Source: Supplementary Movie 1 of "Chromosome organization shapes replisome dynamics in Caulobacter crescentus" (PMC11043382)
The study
The authors use time-lapse microscopy of live Caulobacter crescentus to follow the replisomes, the protein machines that copy DNA. This bacterium has one circular chromosome, copied once per cell cycle by two replisomes, one for each chromosome arm. The authors ask how the two are arranged in the cell during replication.

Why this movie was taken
It is the basic recording in the wild-type background (CB15N). DnaN, the replisome β-clamp subunit, is fused to superfolder GFP and expressed from its native locus. Cells grow on an M2G minimal-medium agarose pad at 28 °C. A single panel overlays phase contrast (grey; cells appear dark) with DnaN-sfGFP fluorescence in a false-colour scale, from dark purple (weak) through red and orange to yellow-white (strong). Frames are 2 min apart; the printed clock (h:min) runs from 00:00 to 03:18. Scale bar 10 µm.

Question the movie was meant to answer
How is the DnaN signal distributed inside individual cells, and does this change as they grow and divide?

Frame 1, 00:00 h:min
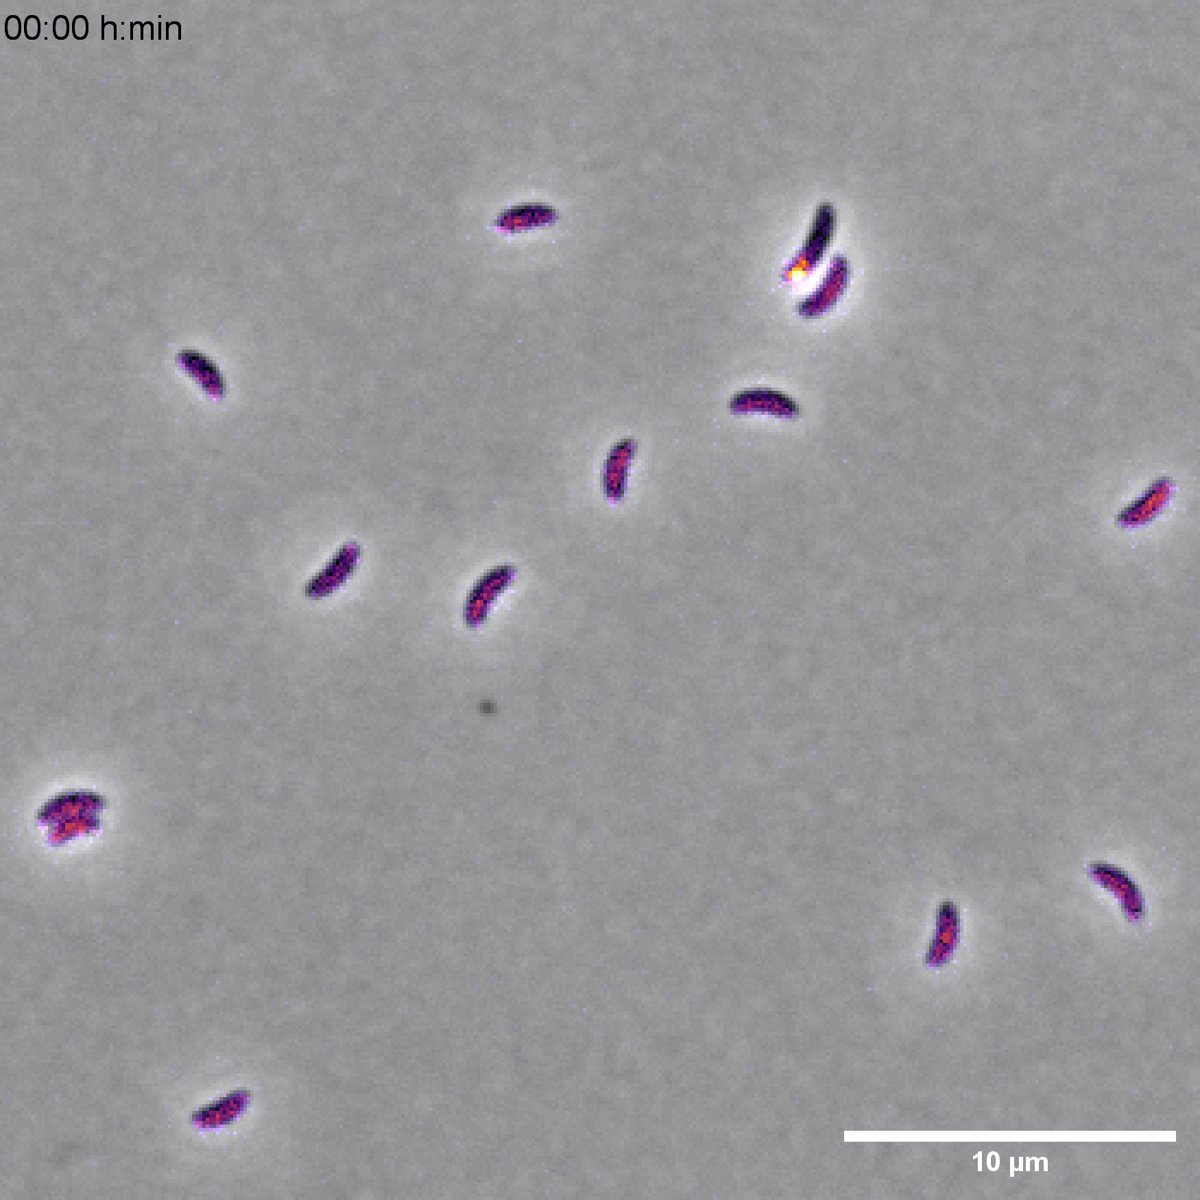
Nearly all of these Caulobacter cells appear to be in G1, with the replication machinery unassembled: DnaN-sfGFP is weak and spread through short, curved bodies about 2 µm long, with no dominant focus. DnaN is the ring-shaped β-clamp that tethers DNA polymerase to its template. Free clamps diffuse through the cytoplasm, whereas clamps loaded at forks gather into a bright spot, so a focus reports active replication.

From other work, a newborn swarmer cell holds its single origin at the old pole and blocks initiation with CtrA. As it becomes a stalked cell, CtrA is cleared, DnaA opens the origin, and two replisomes set out along the two chromosome arms. The similar small size of the cells suggests a synchronized swarmer population, though the background does not say so.

One cell is the exception. It is somewhat longer than most and concentrates DnaN in an intense focus near one pole, while the rest of its body is dim, as expected if much of its clamp pool has been recruited. It has probably begun replication near a polar origin, although a single frame cannot establish its replication stage or exclude an aggregate. The movie will test when the other cells assemble foci, and whether their two replisomes stay together or separate.

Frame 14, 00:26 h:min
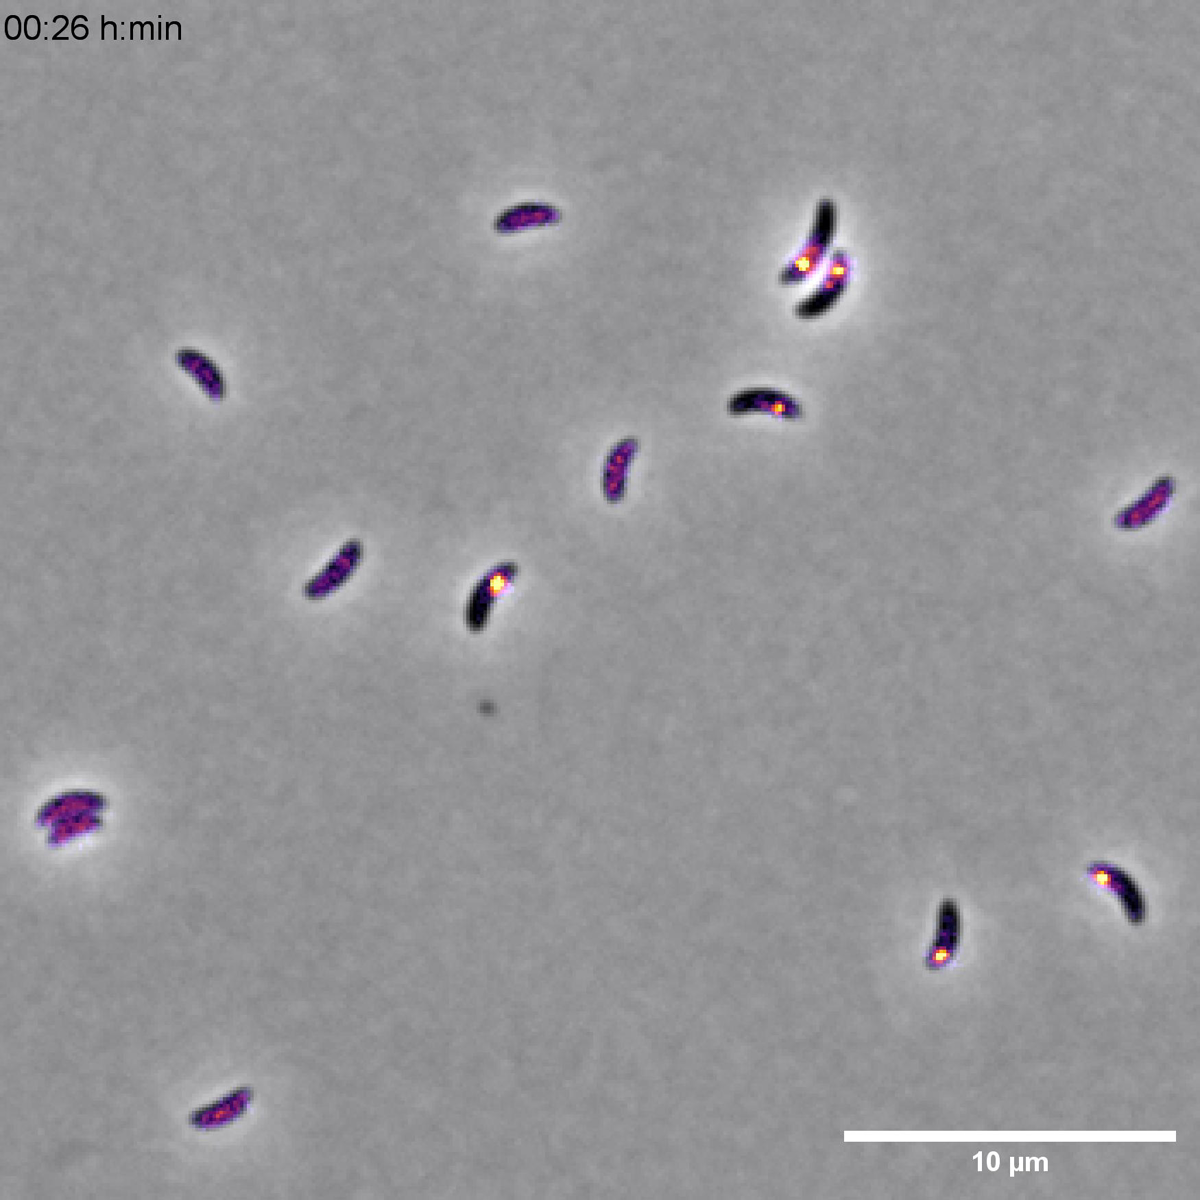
Five more cells have begun replicating: each gathers its DnaN into one focus at or near a pole, while the rest of its body loses signal. The first switches at 00:02, two more by 00:06–00:08 and another two by 00:10–00:12. Each goes from diffuse to focal within 2–4 min, and the matching loss of diffuse signal points to existing clamps being recruited to new forks rather than to new synthesis. Probably DnaA has opened the origin and the clamp loader is placing rings on both arms.

Foci that form at the extreme pole then move inward, as in three of these cells. The replisomes may be following DNA as it is pulled through them. Motion is not always inward: in the cell near the centre of the field the focus forms a little inside the pole and first slips toward it until about 00:18. The early cell's focus also shifts inward, making an inert aggregate less likely. Its signal sometimes looks elongated, perhaps from two briefly separated replisomes, but single foci dominate.

The other eight cells remain diffuse, so any synchrony is loose; they have probably not yet initiated.

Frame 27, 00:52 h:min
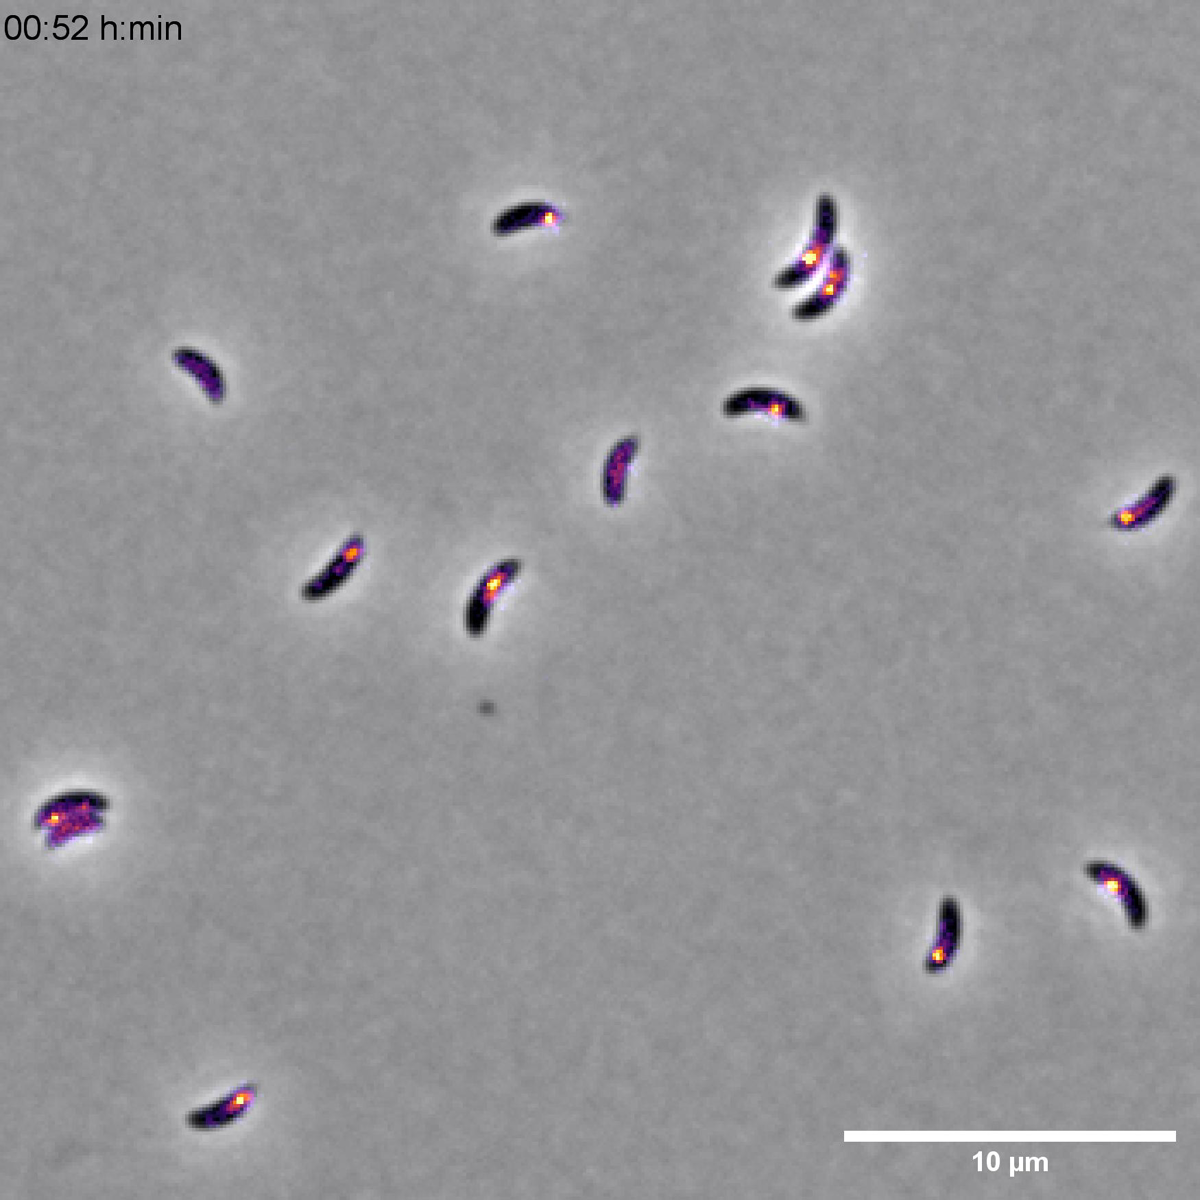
Replication has now spread to most of the population: five of the eight waiting cells gather DnaN into a focus near one pole, leaving three diffuse. The upper cell of the touching pair at far left switches at 00:30, another at 00:32–00:34, and three more at 00:46–00:48. Each transition is abrupt although start times differ widely, suggesting that cells vary mainly in when they license the origin, probably through CtrA clearance and DnaA activity, rather than in how fast they load clamps.

Several new foci are brightest when first seen, then soften as some signal returns to the body. Perhaps early forks share one compact site before spreading slightly, though focal drift could contribute.

Among earlier starters, the strongly curved cell at lower right splits its signal into two weak maxima about 0.7 µm apart at 00:42–00:44, then regains one bright focus farther inward by 00:48, consistent with two replisomes parting and meeting again. Another cell's focus stays near its pole. One of the touching cells at upper right now shows two adjacent maxima, and others look elongated, so resolvable pairs are not confined to one cell.

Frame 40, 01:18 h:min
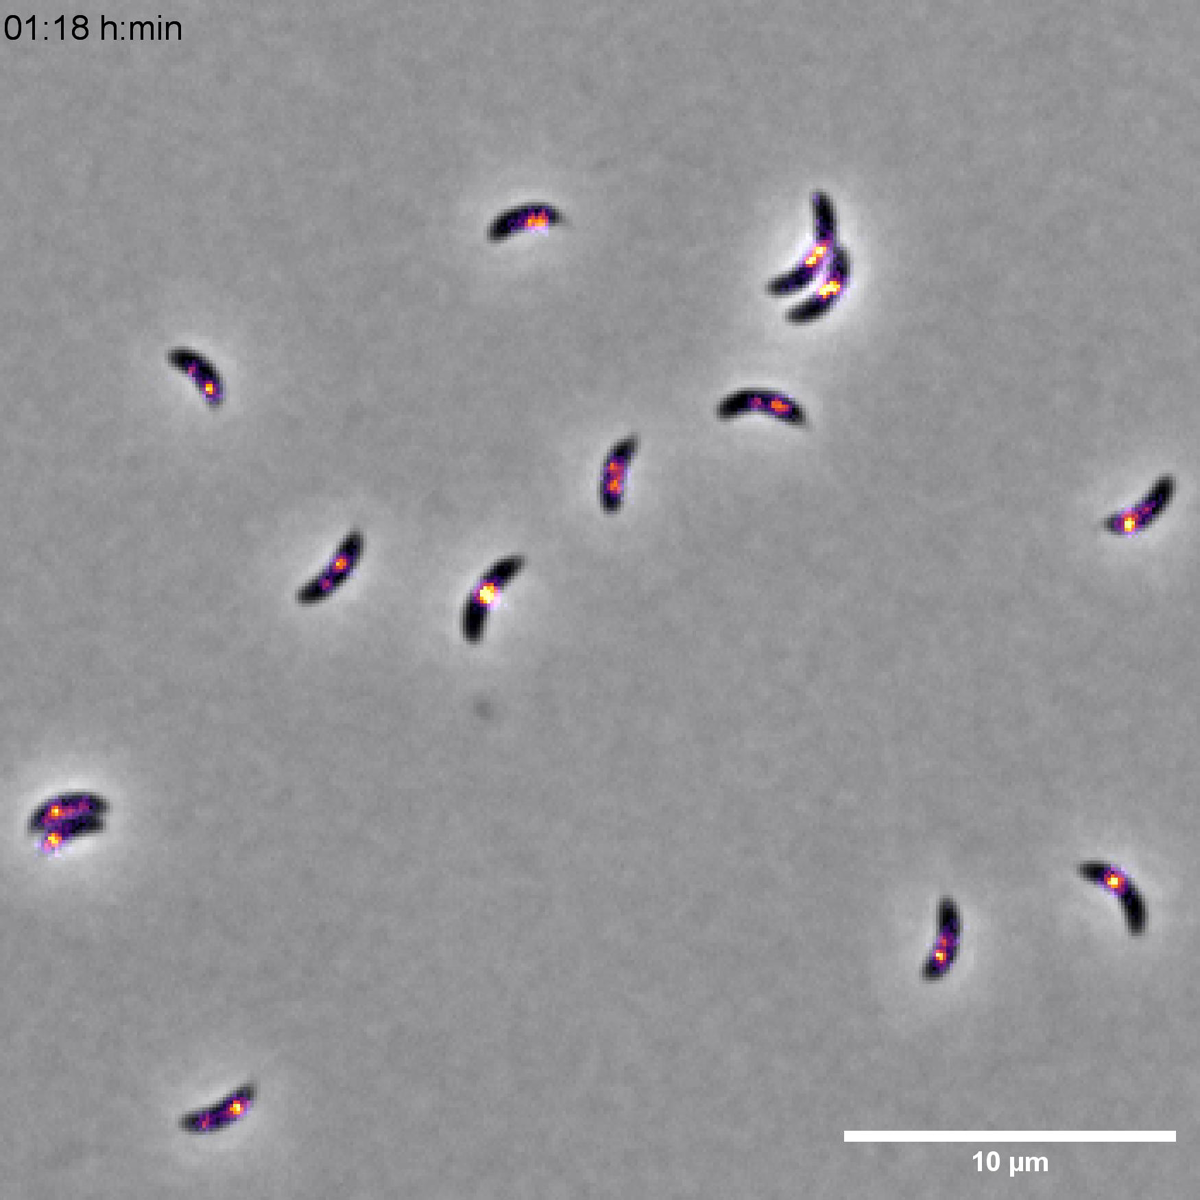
The last three waiting cells now concentrate their DnaN, so replication has probably begun throughout this population. The upper-left cell forms a polar focus at 00:58, and the lower cell of the far-left pair shows one near its pole at 01:16. The central cell stays diffuse through 01:16, then shows two modest maxima nearer mid-body while both its ends dim. These may be new forks, but a single time point cannot confirm it.

In replicating cells, the two replisomes appear to separate and rejoin. In the upper-right pair, the upper cell's focus resolves into two spots from about 01:06, roughly 0.5–0.7 µm apart for some 10 min, then becomes nearly continuous by 01:18, while its neighbour's two maxima had fused into one by 01:00. Flexible DNA between forks probably permits such excursions. The top cell's focus shifts inward, but the horizontal cell's reaches mid-cell at 01:04 and then retreats, so inward travel is not strictly one-way. Weaker second spots in several cells could be the other replisome or clamps left behind on copied DNA.

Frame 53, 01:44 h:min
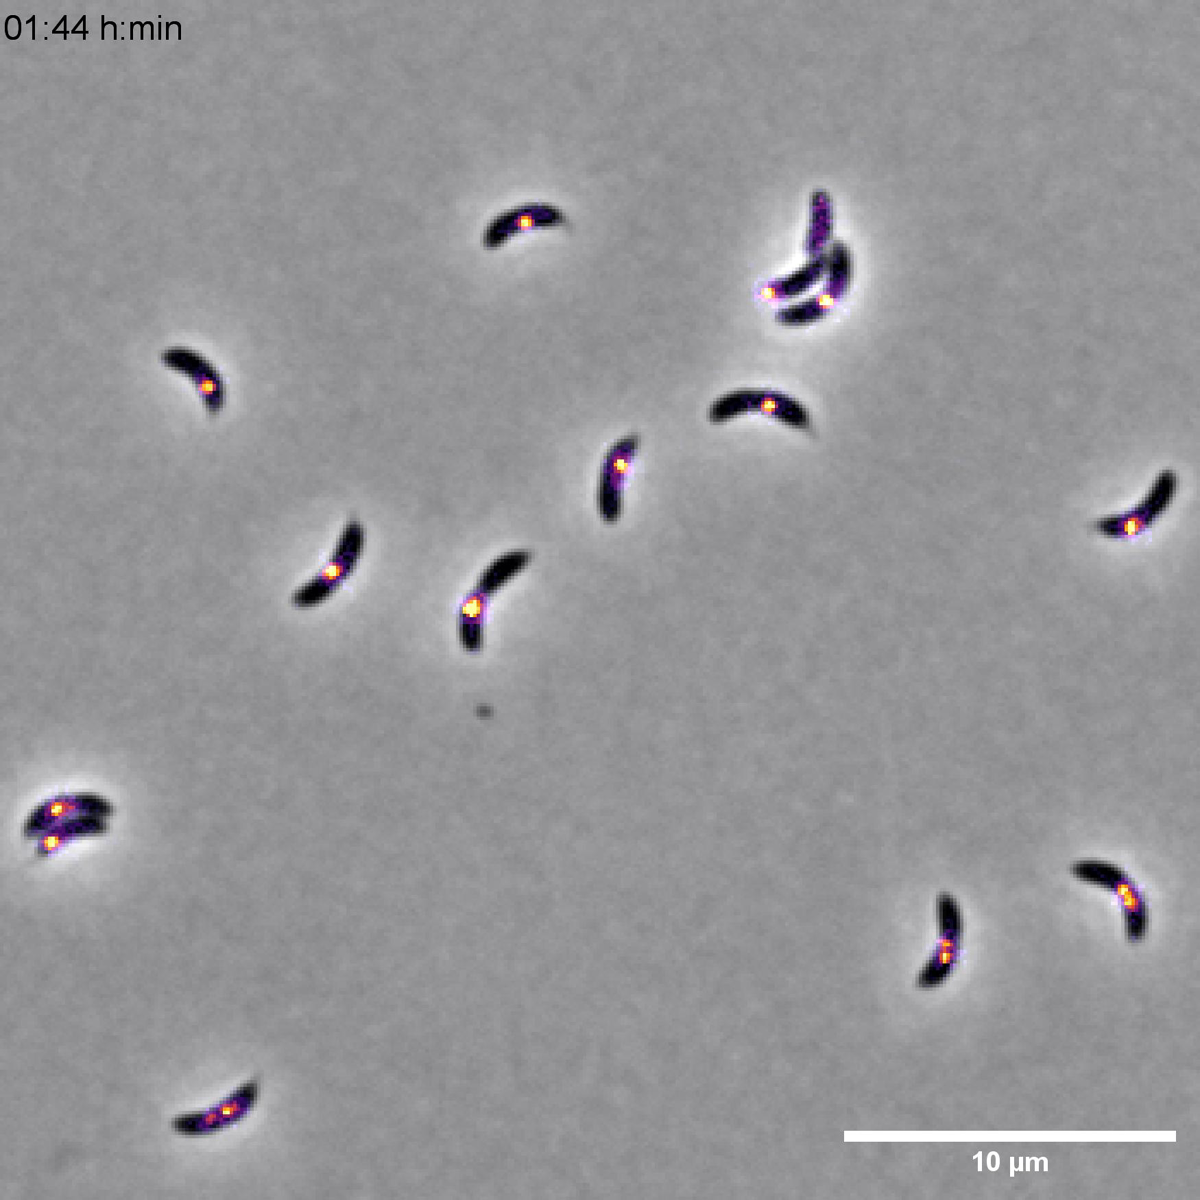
The upper cell of the upper-right pair has finished replication, and its daughters now follow different programs. Its two replisomes part once more at 01:22–01:24, close up by 01:28, and at 01:30 DnaN is diffuse along the whole body, as expected when forks meet at the terminus and clamps are unloaded. A faint spot appears at one half's outer pole at 01:42, and by 01:44 that half has gathered its DnaN there and its body has dimmed, while the other half stays diffuse. That contrast implies the cytoplasm is already partitioned. The focal half is probably the stalked daughter, re-initiating at a polar origin 12–14 min after the clamps dispersed; the diffuse half is probably the swarmer, held in G1 by CtrA.

The large-focus cell near the centre is pinching, with its focus beside the constriction, so division can begin before its clamps disperse.

The central cell's new focus sharpens at 01:20, weakens and shifts between 01:22 and 01:28, then becomes steadily bright. Its DnaN never returns to an even spread, so forks probably formed at about 01:18 and took some 10 min to settle. Elsewhere, single foci are common and several sit closer to mid-cell, but the lower-right curved cell keeps two spots about 0.6 µm apart from 01:32 to 01:40, and the horizontal cell's replisomes separate at 01:32–01:34, then rejoin.

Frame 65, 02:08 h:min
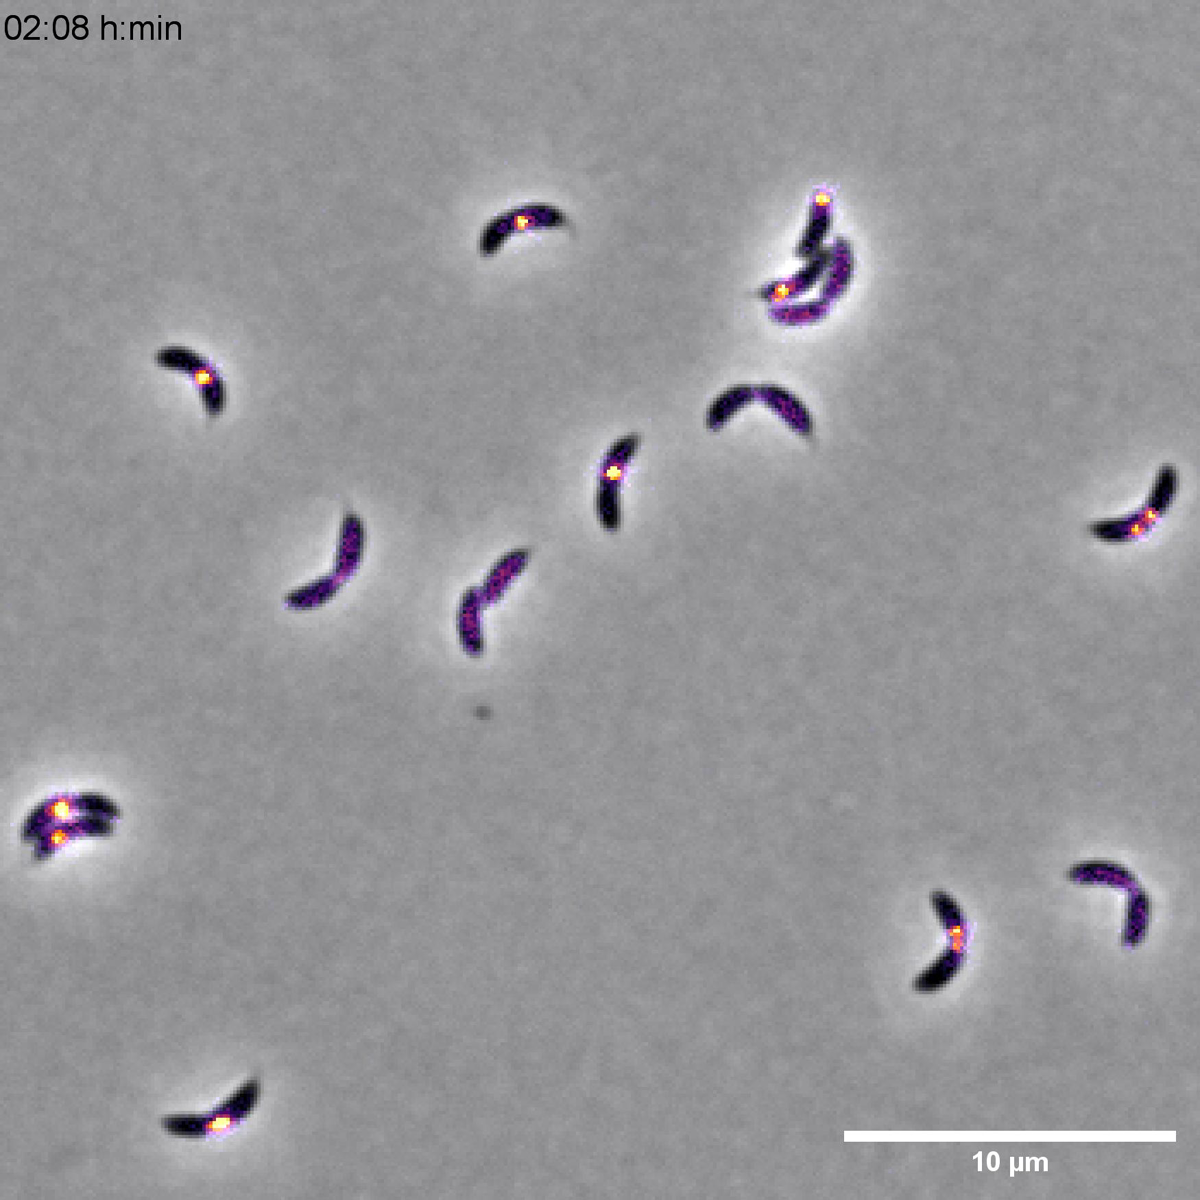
Five more cells finish replicating, and the proposed swarmer daughter now starts its own round. The lower cell of the upper-right pair loses its focus by 01:46, the pinching cell by 01:48, the horizontal cell and the lower-right curved cell by 02:00, and the left-central cell fades at 02:04 and is diffuse by 02:06. Three of these show a single compact focus near mid-cell just before it disappears, consistent with both forks converging on a terminus near the division plane, followed by clamp unloading. In the pinching cell, released DnaN fills both halves, so the cytoplasm was probably still continuous despite the constriction.

In the divided upper-right cell, one daughter stays diffuse through 02:06, then concentrates DnaN at its outer pole at 02:08, about 24 min after its sibling, whose focus has moved slightly inward. This delay supports the swarmer-stalked assignment; CtrA clearance is the likely trigger.

Replisomes can also stay apart for longer than a brief excursion: the lower-right-central cell shows two spots, mostly 0.5–0.8 µm apart, in nearly every frame from 01:44 to about 02:02, and the right-hand cell mostly shows two from 01:54 onward. Both pairs lie around mid-cell, so the forks remain neighbours without merging.

